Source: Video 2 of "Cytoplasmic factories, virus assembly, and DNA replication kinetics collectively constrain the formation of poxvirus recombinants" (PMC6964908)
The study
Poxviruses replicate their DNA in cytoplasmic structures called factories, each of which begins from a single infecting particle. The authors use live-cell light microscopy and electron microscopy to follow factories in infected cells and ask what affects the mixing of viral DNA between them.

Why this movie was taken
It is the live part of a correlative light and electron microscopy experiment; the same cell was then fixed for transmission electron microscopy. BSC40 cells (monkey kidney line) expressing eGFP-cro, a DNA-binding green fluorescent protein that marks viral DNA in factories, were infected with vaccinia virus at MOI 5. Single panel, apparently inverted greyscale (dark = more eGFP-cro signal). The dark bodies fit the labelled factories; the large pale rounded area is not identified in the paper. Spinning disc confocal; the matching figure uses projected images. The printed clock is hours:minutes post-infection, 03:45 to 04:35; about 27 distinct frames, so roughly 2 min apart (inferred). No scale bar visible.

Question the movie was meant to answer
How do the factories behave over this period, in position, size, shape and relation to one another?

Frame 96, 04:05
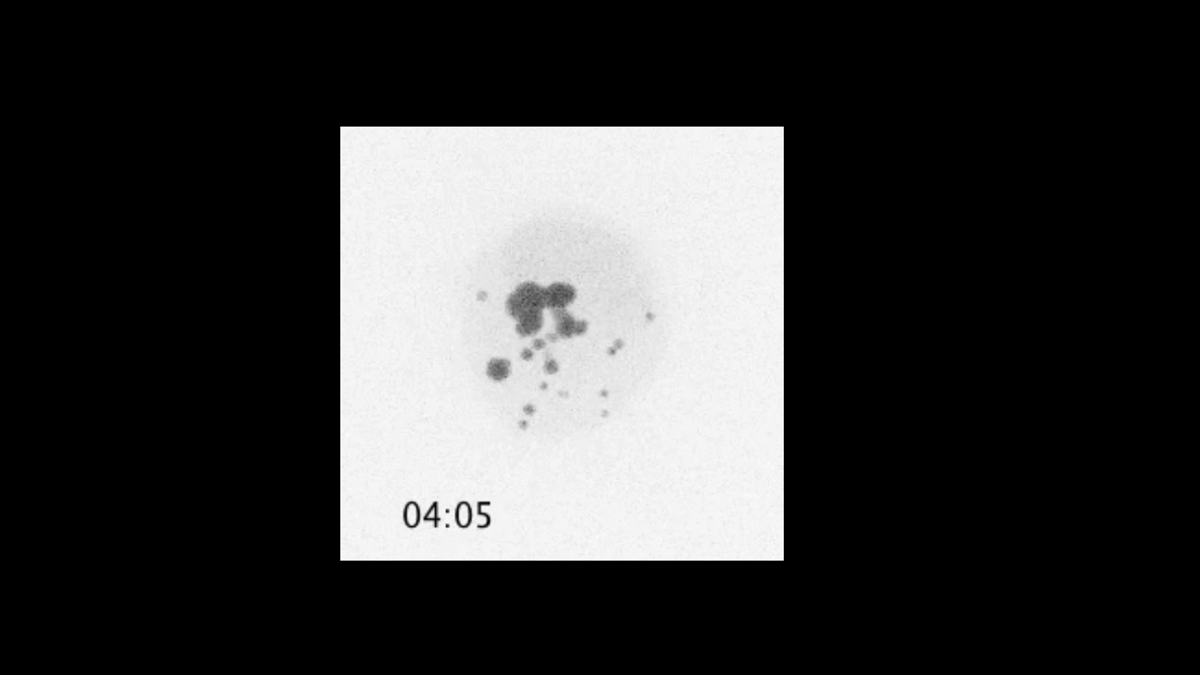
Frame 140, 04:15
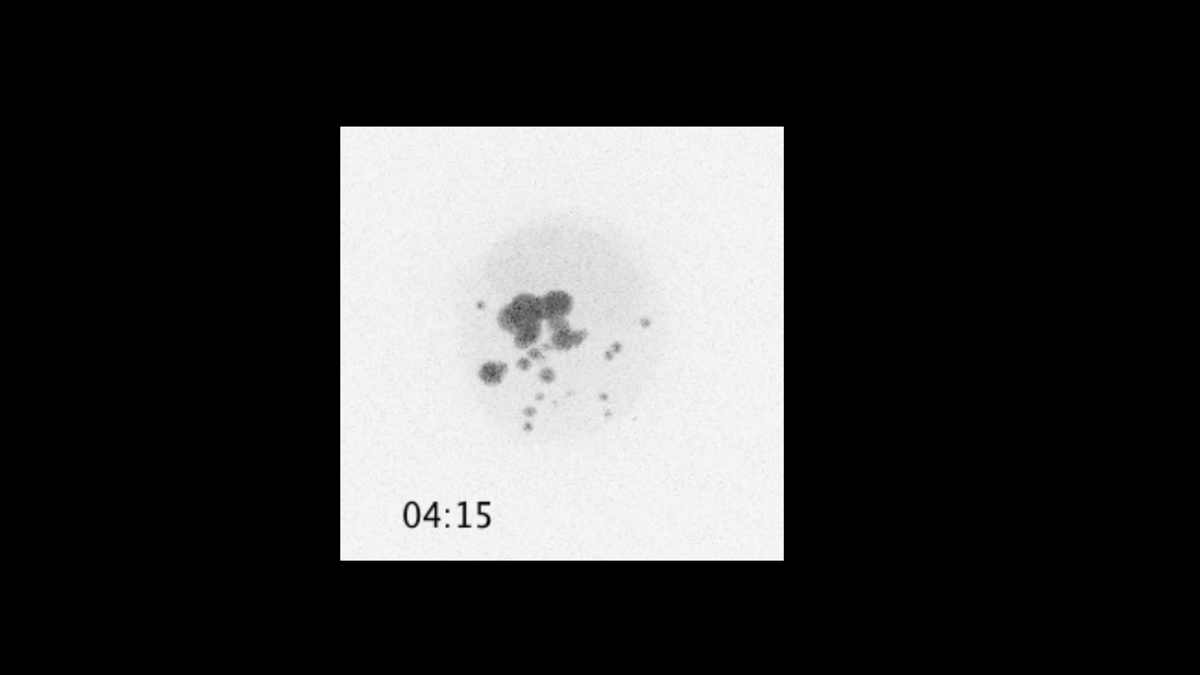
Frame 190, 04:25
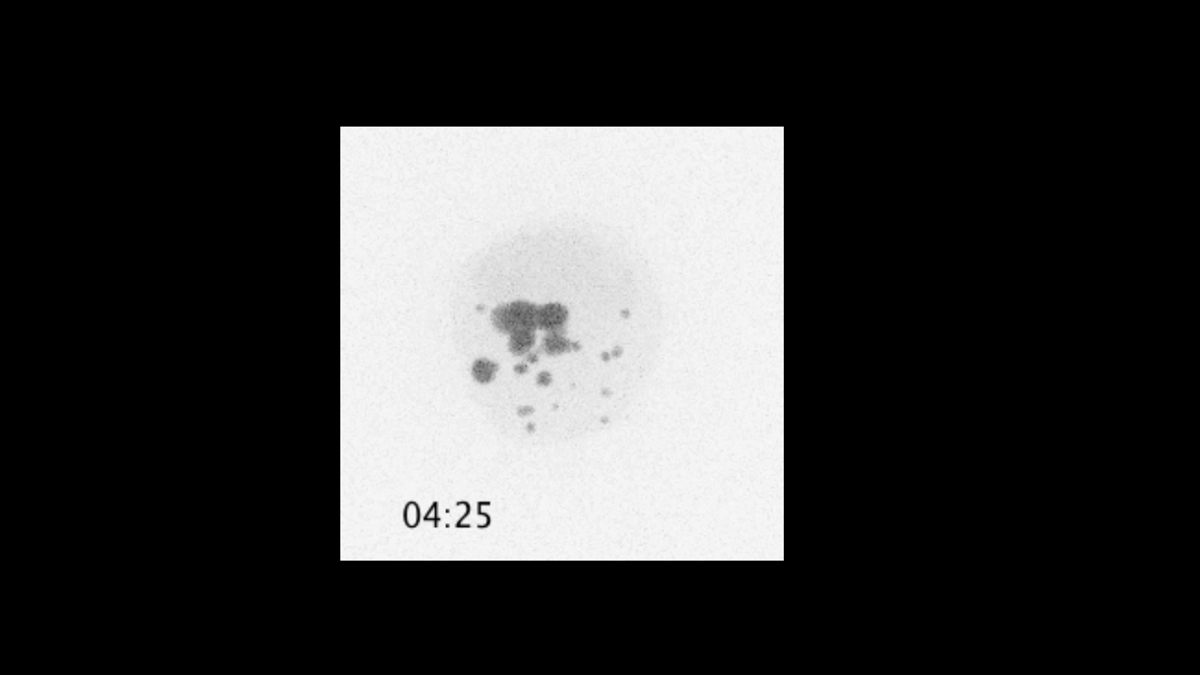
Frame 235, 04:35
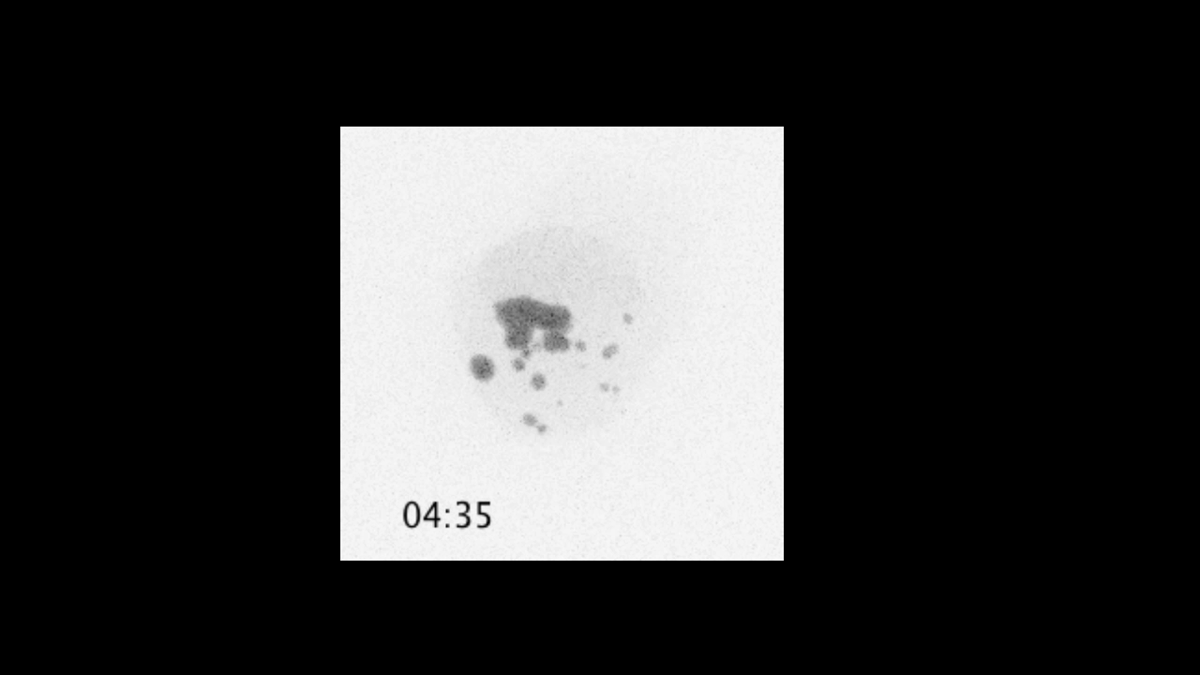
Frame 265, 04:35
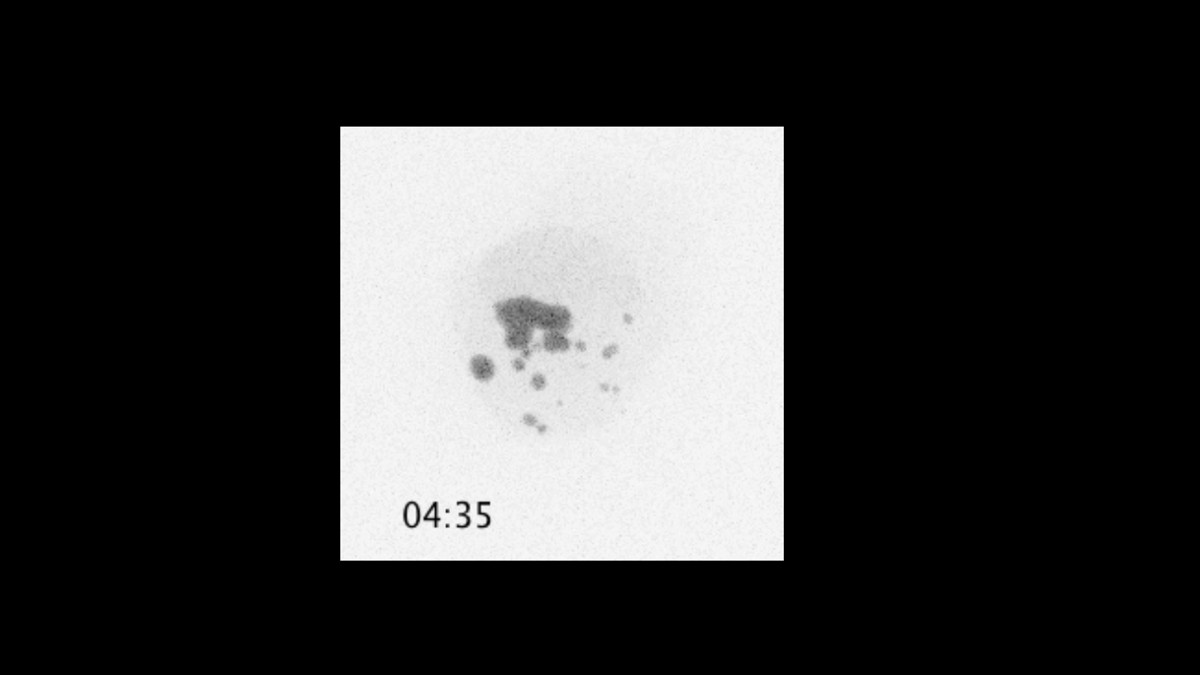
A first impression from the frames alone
Factory compaction coincides with a possible bleb and a cell-wide rearrangement in the last interval. Seen: between 04:30 and 04:35 several things change together. The two dense factories become a smooth bar and the pale flank lobe disappears. The bar tilts so that one end moves away from the nuclear side. A faint haze appears beyond the nucleus, near that end. Two small factories on the far side, well apart at 04:30, end up side by side, and the distal pair swings round. Earlier intervals show slower, piecemeal changes. Inference: one contraction or pressure event in the cell may have rotated and squeezed the factories together, so that virus-induced contractility, rather than factory growth, brings viral DNA bodies into contact. Established: vaccinia infection can cause contraction and blebbing. A small tilt or focus change of the whole cell could produce the same set of changes.

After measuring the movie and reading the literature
Cell bulge appears; factories not shown squeezed
In the last five minutes of the movie the infected cell gains a real bulge-like haze beside its nucleus and a few viral DNA bodies shift, but the main cluster had been joining for much longer and did not shrink, and in the one other cell tested, shape change and factory movement showed no relation.

Vaccinia factories are bodies of viral DNA that must meet before DNA from different viruses can mix. The first reader proposed that, in the last interval of this movie, one contraction of the cell squeezed factories together while a bleb formed. The tests that would show this (z-stacks, a membrane marker, seconds-scale imaging, ROCK or myosin inhibition) cannot be run here, and the one replicate test available came out against it.

The movie holds only 11 distinct images, 5 min apart, so the 'event' is one image pair in one cell. Part of it is real. A one-sided haze appears beyond the nucleus, beginning by 04:30 and clear at 04:35, far above background variation. The matched electron micrograph, fixed at 4:40, shows the cell drawn out on that side. I infer a cell protrusion, perhaps a bleb. A nuclear-side halo was also present at the start and lost by 04:05. Edge bulges or halos occur in 3 of 4 cells: this one, S3 and S1, but not flat S4.

The factory part is weaker. The two dense lobes were already joined at 03:45 and the neck between them thickened through the movie. The tilt step is the largest of ten, but continues a drift. The cluster's area changed by 2%, within its range. Two small factories came close, but were almost as close at the start; the distal pair had swung as far before. Displacement in this step was the second largest of ten, with a 10% flattening of the spot field; 04:00-04:05 was more disturbed. Most of the excess came from three peripheral factories.

Does shape change go with factory displacement? In this cell there is a non-significant trend (rho 0.59, p 0.07, 10 intervals). In S3 there is none (rho -0.08, p 0.75, 19 intervals), although single intervals pull both ways: one with bulge growth had the least displacement, while those of bulge onset and one retraction ranked fourth and third. Which came first in S3, contact or bulge, is unresolved, because faint signal at the bulge site is visible when the pair meets. One S4 pair met with no visible bulge, so in that flat cell a bulge was not needed.

Tilt may add to apparent overlap in projected images; the paper shows colliding factories at different heights (Fig 8B). The paper prints the 4:30 and 4:35 stills and reports a collision; it shows but does not discuss the projection. Vaccinia-induced contraction and blebbing from 2 h are established, as is factory aggregation. What remains is an untested idea that blebbing stirs factories.

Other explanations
1. One contraction or pressure event squeezes the factories together (the first reader's reading): about 8%. For: coincidence in one interval; the S2 trend (p 0.07); 0.90 stretch along one axis of the spot field. Against: the cluster did not compact; the silhouette grows (47959, 52083, 55787 px), though this includes the bulge; mean spacing of small factories 77.2 to 76.1 px, within its range 74.4-77.8; no coupling in S3.

2. Whole-cell tilt or focus change produces every change: about 10% as the full account, much likelier as a contributor to factory overlap. For: single projected images; no z-stack; the faintest spots vary in strength; Fig 8B shows colliding factories at different heights. Against: rigid and affine fits leave 8.2 and 7.5 px, though tilt of a thick cell need not be affine in projection; the haze is new one-sided signal; the TEM projection lies on that side.

3. Re-spreading or lamellar extension rather than blebbing: about 17%. For: the haze has a diffuse edge and the TEM projection is broad. Against: the S3 nuclear-side lobe is rounded and mostly gone about 6 min after its peak. This is another cell; S2 itself cannot decide.

4. Display, bleaching or repeated-frame artefact: rejected for the haze. Cluster peak falls from about 166 to 129 over the movie, with small reversals.

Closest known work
Nearest: PMC5425256 (opened by passages): vaccinia F11 drives RhoC/ROCK-dependent cell contraction and blebbing from 2 h after infection. Same: bleb-like activity in the same time window. Differs: the passages read do not treat factory position or contact.
PMC4985154 (opened by passages; a search for bleb/contract/motil gave no match): same group's live imaging of factories merging into larger assemblies that keep internal ER boundaries. Differs: no link to cell shape found.
PMC9415595 (review, opened by passages): counts and timing of factory collisions. Differs: no mechanical driver in the passages read.
PMC6964908 (source, opened): collisions, 'dancing', trapped cytoplasm.
PMC6249643 (search opening only, not opened): label-free imaging of virus-induced shape changes, including vaccinia.
Left as new: only the unproven idea that blebbing moves factories.

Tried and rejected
Cluster compaction by area and solidity at three thresholds: no shrinkage beyond the series. Rigid or affine motion of the whole factory field: does not fit. Outline change against non-rigid factory displacement: trend in S2, none in S3. The first S3 linking (rho 0.22, p 0.37) included nuclear texture points and failed at the jump near 04:18; the rerun with bright factories and a global shift is used. Its spot sets are small (8-12).
Contact before bulge in S3: the upper-right pair met between 04:06 and 04:09 by eye; automatic detection was noisy. I no longer use this as evidence against coupling: faint specks at the future bulge site are already visible at 04:09, so the order is unresolved at 3 min, and that step had the largest displacement in S3 (5.1 px), partly because the pair merged. The S4 contact with no visible bulge is one event in a flat cell. S2 tracks were linked by hand from detected peaks.

